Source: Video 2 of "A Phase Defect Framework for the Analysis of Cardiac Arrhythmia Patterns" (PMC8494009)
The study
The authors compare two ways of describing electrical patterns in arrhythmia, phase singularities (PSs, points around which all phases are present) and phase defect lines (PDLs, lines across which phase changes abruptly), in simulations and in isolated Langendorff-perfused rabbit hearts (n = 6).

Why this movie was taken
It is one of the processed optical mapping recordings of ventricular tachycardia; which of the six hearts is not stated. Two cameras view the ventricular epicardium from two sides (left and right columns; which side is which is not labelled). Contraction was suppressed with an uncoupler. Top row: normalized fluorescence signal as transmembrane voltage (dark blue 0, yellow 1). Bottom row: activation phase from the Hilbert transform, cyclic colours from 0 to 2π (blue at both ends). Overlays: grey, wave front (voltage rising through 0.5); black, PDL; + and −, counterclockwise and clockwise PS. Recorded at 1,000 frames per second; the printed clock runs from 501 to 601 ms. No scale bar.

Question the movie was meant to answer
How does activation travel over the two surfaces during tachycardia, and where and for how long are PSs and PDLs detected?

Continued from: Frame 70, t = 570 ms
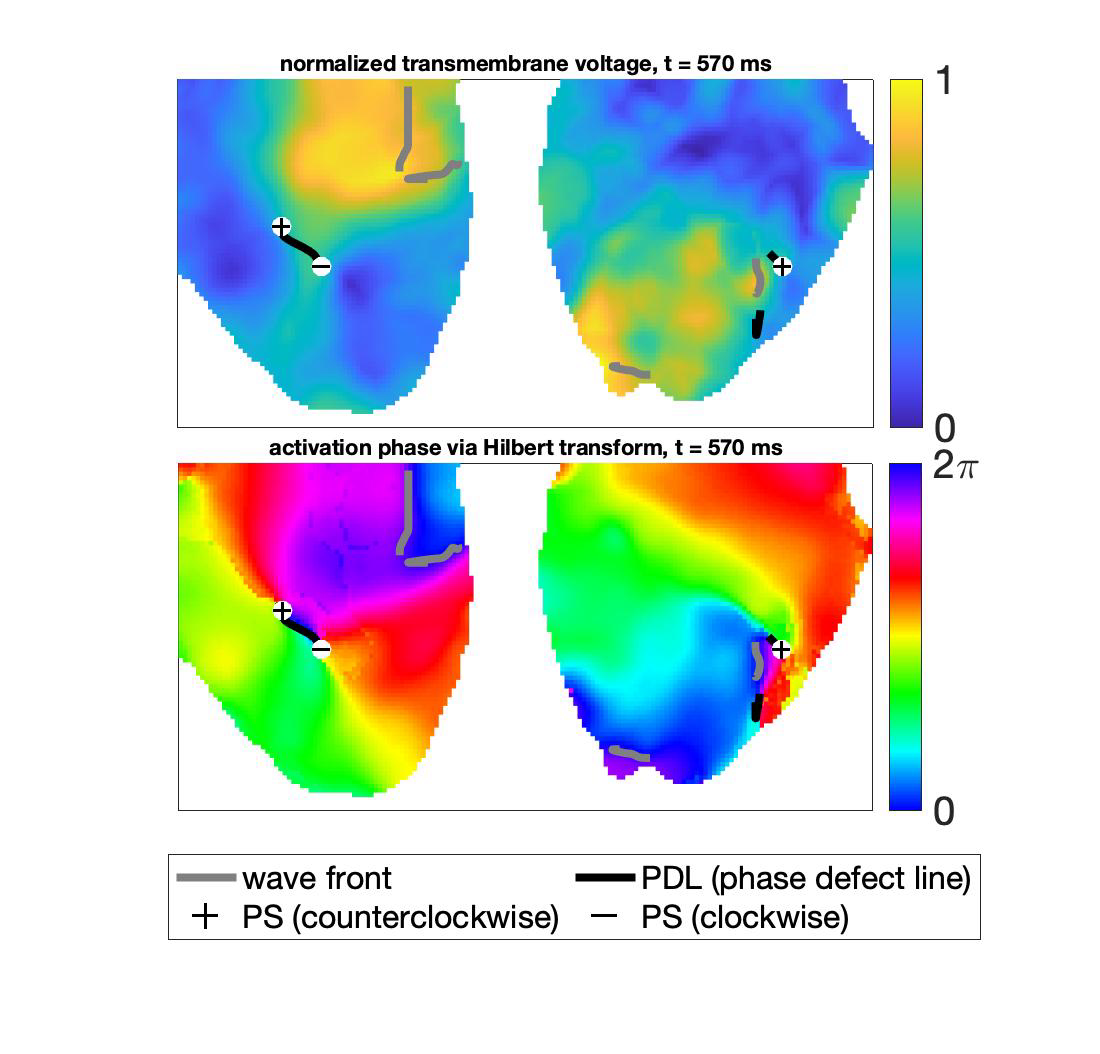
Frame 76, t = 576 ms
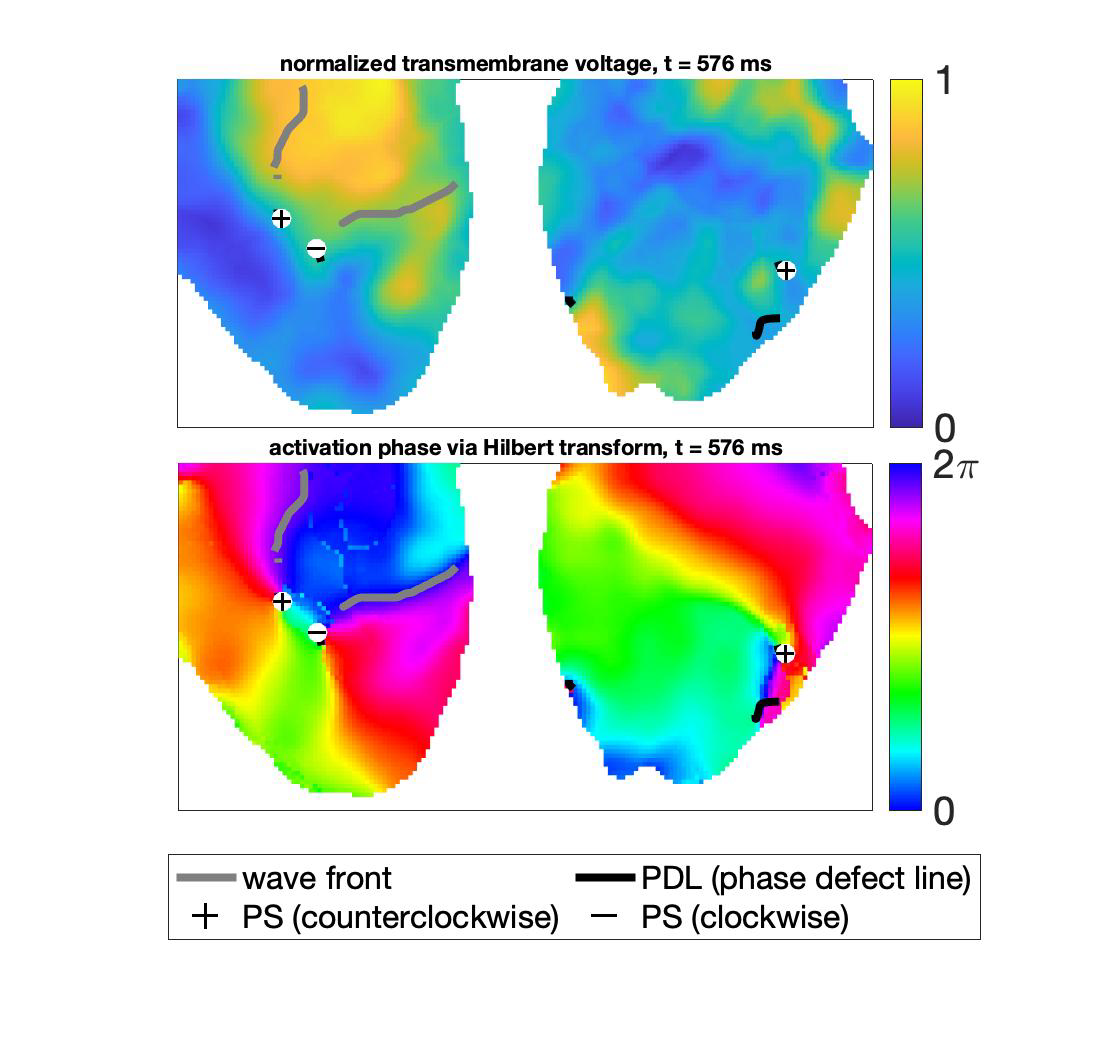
The basal excitation has not entered the apical muscle directly. In the view with the clockwise pivot, it has split around the line instead. From 571 ms the front spread rapidly across already depolarized basal muscle and reached the PSs. By 573 ms it had broken into two arms, one descending the far flank clockwise around its PS, the other crossing basally toward the opposite flank, counterclockwise around the second. No front passed between them, where apical cells are still repolarizing. This is the start of a figure-of-eight pattern, though neither turn is complete; the second arm was absent last cycle. The PDL shrank to a trace once basal cells had fired, probably because the phase difference across it narrowed. Both PSs outlast it. On the far flank, a tongue of depolarization runs ahead of the drawn front.

In the other view, the apical front died out by 573 ms and basal patches are depolarizing again, beginning the next cycle. The counterclockwise PS stays fixed, while the edge PDL bends outward without carrying a PS.

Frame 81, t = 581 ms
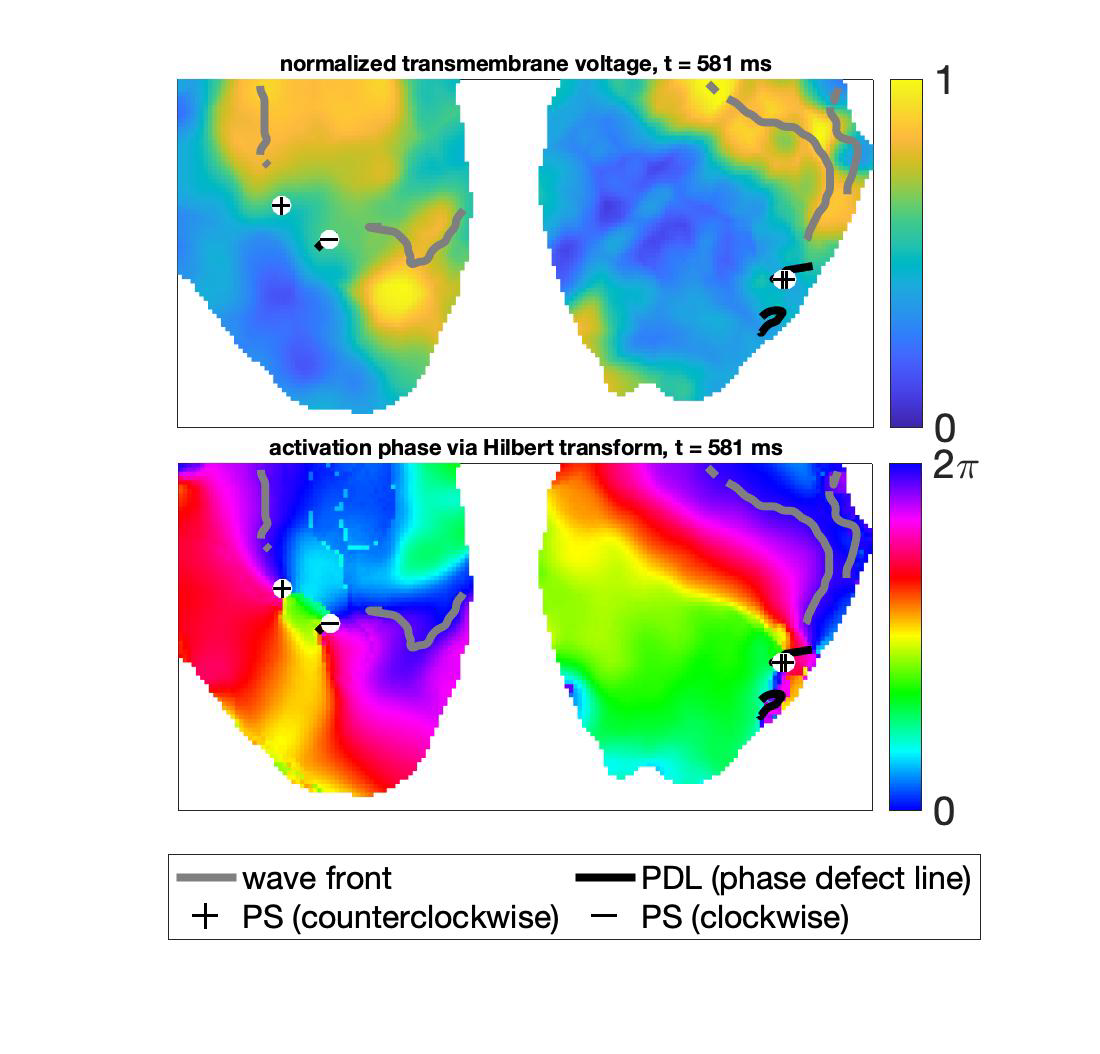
Basal excitation keeps travelling around both ends of the former block in the view with the clockwise pivot. One arm creeps toward the opposite flank, where cells are still at low voltage but late in their cycle. The other descends the far flank and bulges into the depolarized tongue. The drawn front trails mid-voltage by roughly 10 ms across this view, so the tongue's lead alone does not show a separate path. But its cells passed mid-voltage within about 3 ms of one another, at 572–574 ms, which does suggest fast fibre-directed or subsurface spread. No front crosses between the PSs, which drift slightly apart. This supports the figure-of-eight reading, but neither arm has closed its circuit.

In the other view, the next beat starts from separate basal (577 ms) and flank (579 ms) fronts, which join by 581 ms into a long oblique front like that at 537 ms, about 44 ms later. A PDL again connects the counterclockwise pivot to the flank edge at 579 ms. At 580 ms the PS disappears while the line remains; by 581 ms overlapping markers return and the line has split. The pivot therefore probably persists as a changing block line, here near the less certain edge.

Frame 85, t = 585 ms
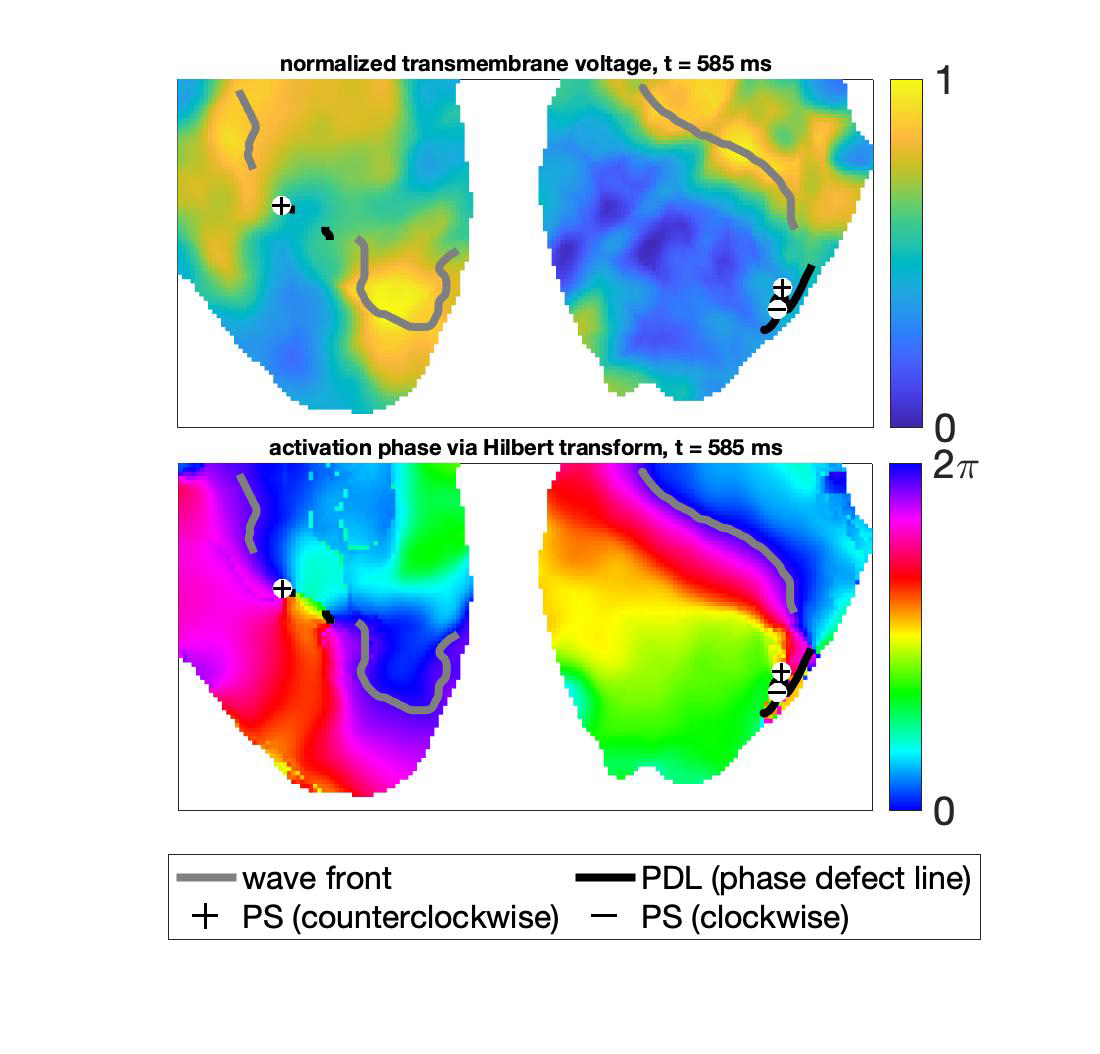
Both arms are closing on the apical muscle, which is moving late in phase and probably regaining excitability. In the view with the paired pivots, the far-flank front bulges apexward into the depolarized tongue, while basal cells behind it repolarize. On the opposite flank the drawn front creeps toward the edge, but a strip of cells ahead of it depolarizes almost at once: most pass mid-voltage at 581–584 ms, just as the depolarization led by the counterclockwise arm reaches them. Last cycle the same flank took about 10 ms, filling from its apical end toward the base. The strip may therefore be the arm's leading edge, carried fast, or input from deeper or unseen muscle. No front crosses between the pivots. At 585 ms the clockwise PS gives way to a compact PDL at the same site, as at 553 ms, so the pivot probably persists.

In the other view, the flank-edge front vanishes by 582 ms, leaving one oblique front whose basal end advances while the end nearest the pivot barely moves. The PDL fragments reorganize into one line along the edge. PSs on it change number each millisecond and their net sign flips between counterclockwise and zero, so rotation cannot be read reliably there.

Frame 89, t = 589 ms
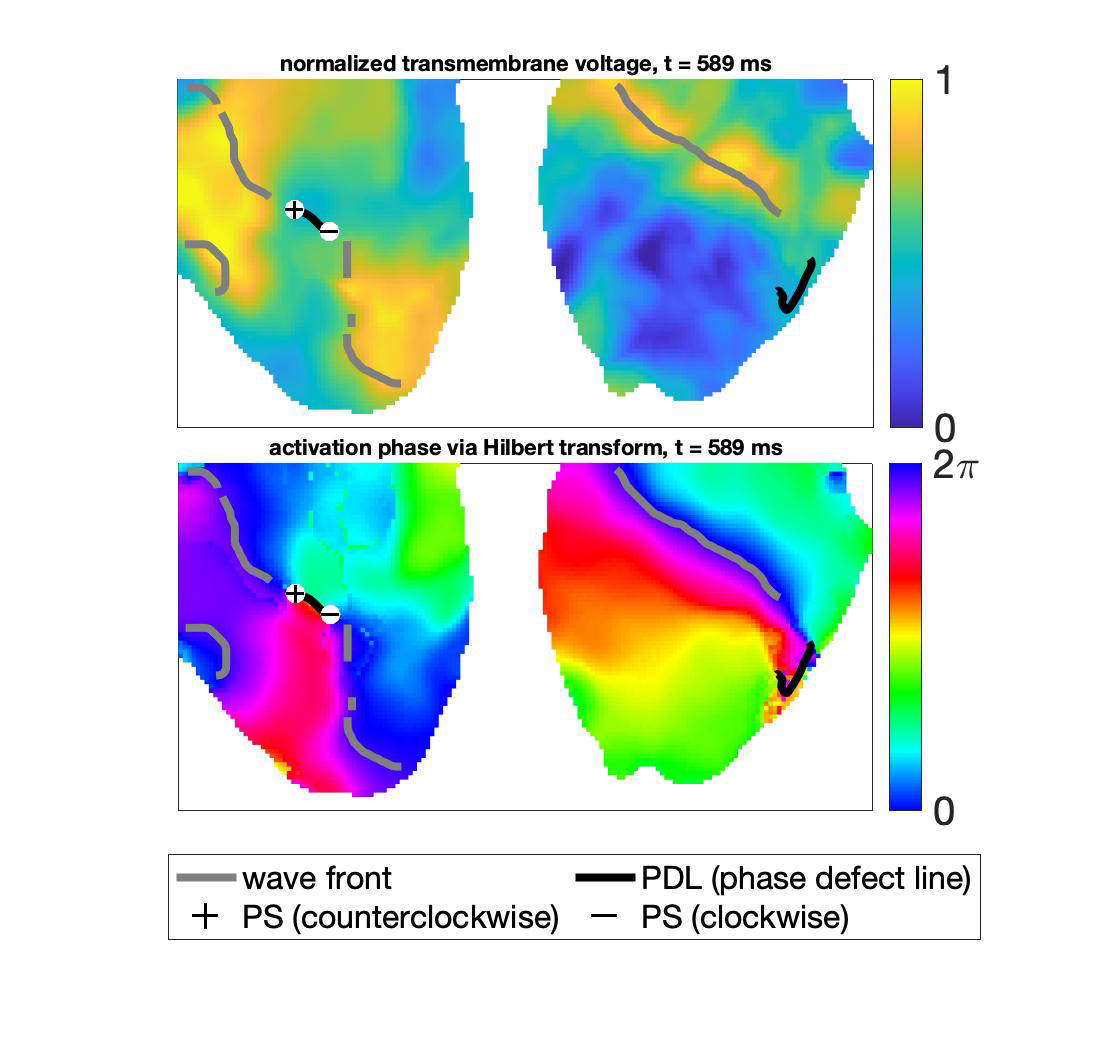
The apical muscle between the paired pivots is now being approached from three directions. On the far flank, the front's edge limb died out by 588 ms as that flank finished activating. The remaining front faces inward and apexward, continuing the clockwise turn. On the opposite flank, the counterclockwise arm advances into a strongly depolarized strip, while a separate front emerges at the edge at 588 ms and grows inward, about 44 ms after the similar fragment at 544 ms. The repeat suggests input from muscle out of view, but cells at that edge passed mid-voltage about 1 ms after those just inside, so they did not clearly lead this time. A surface figure-of-eight is neither confirmed nor excluded, and neither circuit has closed. A PDL rejoined the pivots at 586 ms, where repolarizing basal cells abut late-phase apical cells, so block is probably returning. The PSs now draw together; the counterclockwise one disappeared at 587 ms while the line remained.

In the other view, the oblique front creeps apexward as basal cells repolarize. The edge PSs vanish by 588 ms but the hooked PDL persists, again outlasting its points.

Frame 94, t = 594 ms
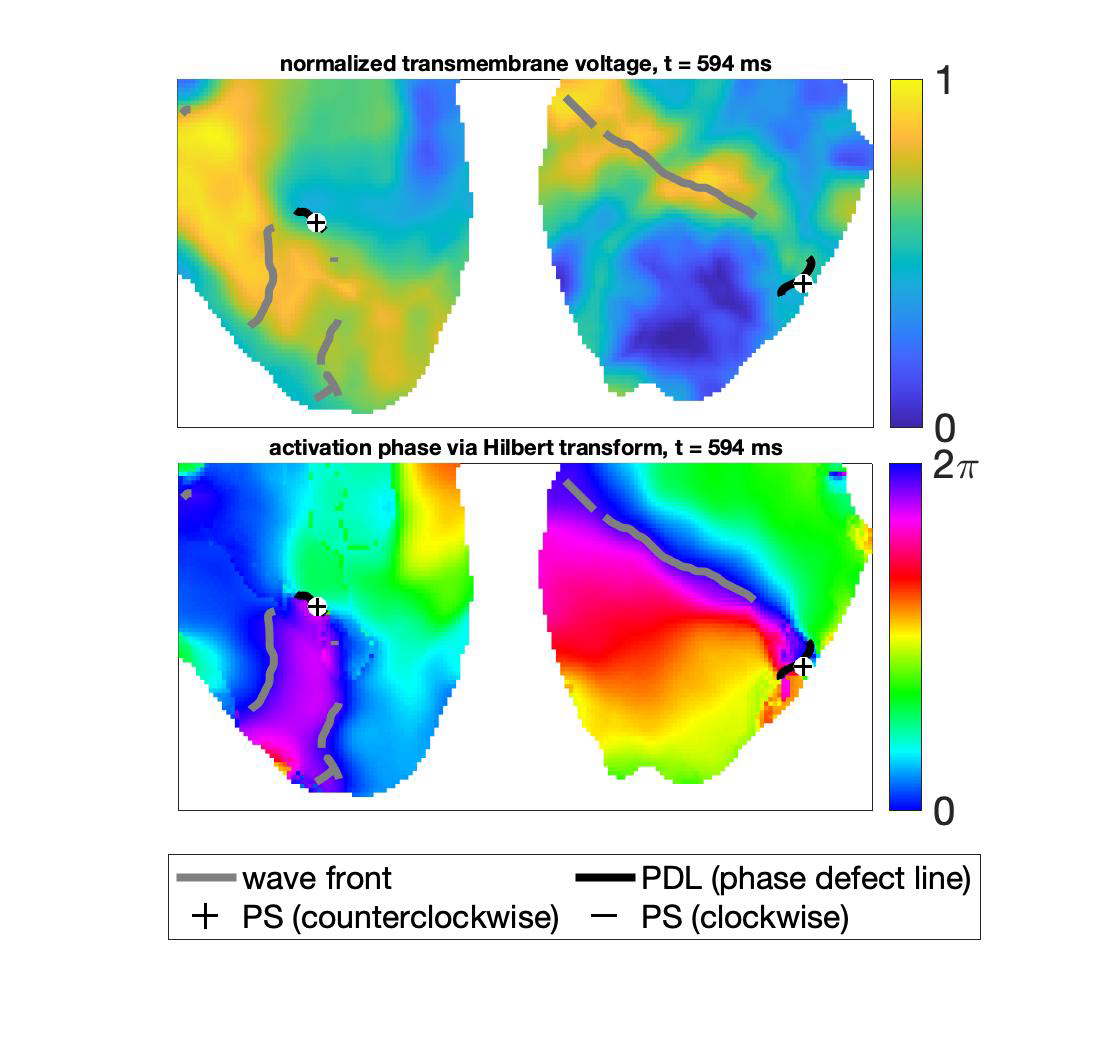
On the opposite flank, the counterclockwise arm's front and the front from the edge met and fused at 590–591 ms. That flank had passed mid-voltage almost in unison at 581–584 ms, so the meeting crests fit input from two sides but do not prove two separate sources. The fused front now moves inward while the clockwise arm swings toward the apex. Muscle in the shrinking corridor between them is already depolarizing, so a collision looks imminent, on schedule with those at 508 and 553 ms. A basal remnant at the flank edge has nearly burned out. No front crosses the PDL, where basal cells are mid-cycle and probably refractory, so the new waves may be penned in as at 558 ms.

The block line is drawn throughout, while its PSs vanish at 591 and 593 ms and a single clockwise PS at 592 ms gives way to a single counterclockwise one at 594 ms, perhaps from overlapping markers. Its ends therefore cannot be read as separate rotors here.

In the other view, the front's flank end sweeps apexward while its inner end hardly advances. A counterclockwise PS returned to the edge PDL at 590 ms and stays, making counterclockwise rotation somewhat more credible there, although edge detection remains less certain.

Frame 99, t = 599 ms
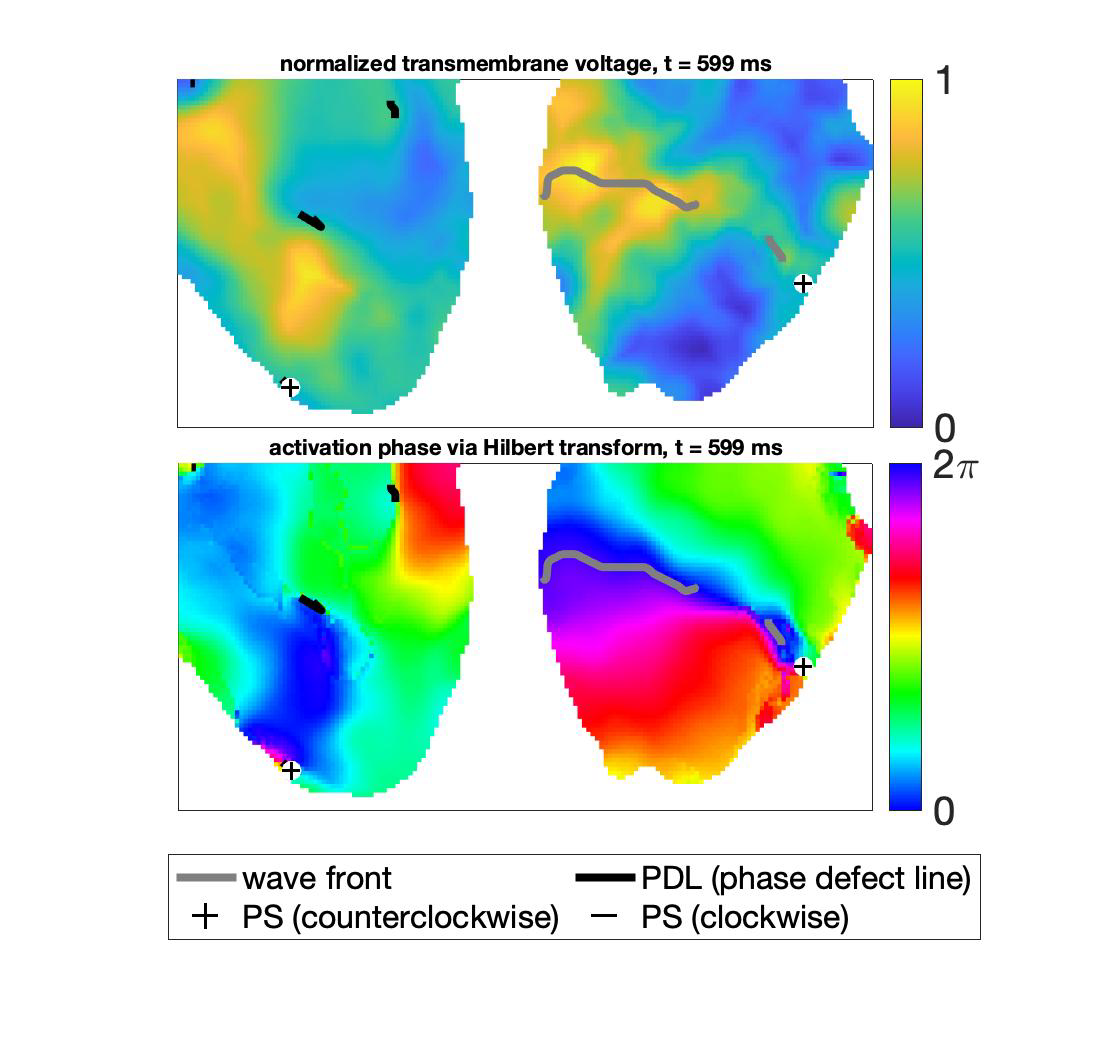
The two waves have collided on schedule in the view with the paired pivots, and their last excitable pocket has burned out. The facing fronts joined beside the PDL at 597 ms, about 44 ms after the previous collision. They formed a loop that shrank from all sides and vanished by 599 ms; no front crossed the line, which fits refractory basal cells beyond it. The pocket was already strongly depolarized, so its cells probably fired almost together. The PDL stays without a PS from 595 ms, as if block remains but no rotation can be read. A new short PDL at the base separates mid-cycle cells from the late-phase far flank, a possible block for the next beat.

In the other view, the oblique front pivots apexward and the flank strip again depolarizes ahead of it, one cycle after 553 ms. Here the PDL fades by 598 ms while the counterclockwise PS persists, so neither marker is consistently the more durable.

